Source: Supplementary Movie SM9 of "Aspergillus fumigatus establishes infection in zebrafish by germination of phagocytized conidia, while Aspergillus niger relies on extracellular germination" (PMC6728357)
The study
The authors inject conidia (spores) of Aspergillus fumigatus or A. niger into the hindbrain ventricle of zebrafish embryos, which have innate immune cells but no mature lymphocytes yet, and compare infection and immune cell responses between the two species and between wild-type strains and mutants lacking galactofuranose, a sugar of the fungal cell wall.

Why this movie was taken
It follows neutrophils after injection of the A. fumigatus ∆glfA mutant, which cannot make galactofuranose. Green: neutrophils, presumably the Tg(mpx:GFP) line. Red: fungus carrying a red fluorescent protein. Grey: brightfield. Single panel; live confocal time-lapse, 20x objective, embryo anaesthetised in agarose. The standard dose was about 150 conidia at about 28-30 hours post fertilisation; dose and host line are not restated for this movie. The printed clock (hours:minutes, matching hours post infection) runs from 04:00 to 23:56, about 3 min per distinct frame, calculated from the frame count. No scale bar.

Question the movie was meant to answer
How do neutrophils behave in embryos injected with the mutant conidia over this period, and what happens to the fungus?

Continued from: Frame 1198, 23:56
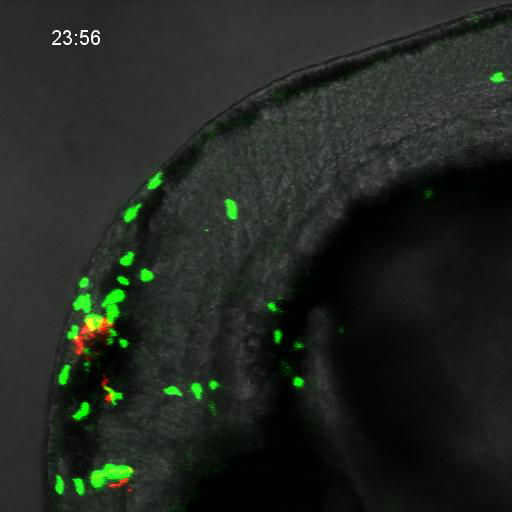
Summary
The embryo confronts *A. fumigatus* ∆glfA spores with innate phagocytes alone. Neutrophils crawl in, probe the spores and often leave, while macrophages, unlabelled here, probably hold and move much of the fungus. Labelled neutrophils in view rise from about 5 at 04:00 to about 30 by 17:00. Early on only one or two patrol the main clump, one shuttling along it from 07:28 to 09:00, and contact there almost ceases from 13:00 to 16:20 while neutrophils gather at the yolk margin and behind the otic vesicle. During that gap the spores pack into one mass. Contact then returns, is continuous from about 18:00, and peaks in small gatherings around 22:20–22:50 and 23:50. The detectable fungal area halves by about 12:00–13:00, partly perhaps through focus and pigment, and later recovers. Spore groups are carried about: the original intermediate clump joins the main cluster at about 17:10, and the next group shifts toward it by 18:30. In a third group, nearest the midbrain, a thin hypha grows from about 19:00 to three and a half neutrophil widths by 23:00, and a second spore elongates from about 21:40. Neutrophils mass along these hyphae from 23:20.

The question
The movie answers it largely for neutrophils and partly for the fungus. Recruitment is clear: few cells at 04:00, a gathering away from the spores at 12:52, sustained contact with the main cluster at 19:12, and many cells around the spores at 23:56. Contacts are mostly reversible, and a neutrophil probably carries and releases one grain at 20:56–21:06. Most fungus is rearranged and persists as grains and clumps, but at least two spores germinate by 24 hours, so restraint is incomplete. Overlap of the two signals does not prove uptake, and killing is not shown. In the authors' wild-type neutrophil movie, cells also gather at the yolk margin (about 09:20–13:20) before massing at the fungus, so this sequence is not special to the mutant. With one embryo per movie, nothing can be assigned to galactofuranose loss.

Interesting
1. Spores pack into one mass around 14:42–14:50 without neutrophil overlap, and grains travel together without attached neutrophils. In the authors' companion movie, labelled macrophages gather the same mutant's spores into a tight mass by 08:00–10:00, and macrophage clusters inhibit germination elsewhere (PMC6091969). I am fairly confident that macrophages do the packing. Labelling both cell types in one embryo, then depleting macrophages, would test it.

2. Germination is seen outside the packed cluster. In the authors' Pu.1 morphant movie of this mutant, where phagocytes should be depleted, filaments appear by about 15:00–17:00 and grow widely by 20:00, earlier than here. This suggests that phagocytes delay growth and that spores outside a macrophage cluster escape first. Confidence is moderate, because pigment and overlap could hide short filaments in the main cluster. Higher-resolution imaging with a fungal viability reporter would test it.

3. Most neutrophil recruitment precedes visible hyphae, yet the firmest late hold is on a hypha. Two cues may act in turn: early signals from macrophages or swelling spores, then hyphal surface. A neutrophil-derived signal such as LTB4 could reinforce gathering. The order is clear, but the cause is uncertain. Blocking LTB4 signalling, and injecting spores that cannot germinate, would separate these.

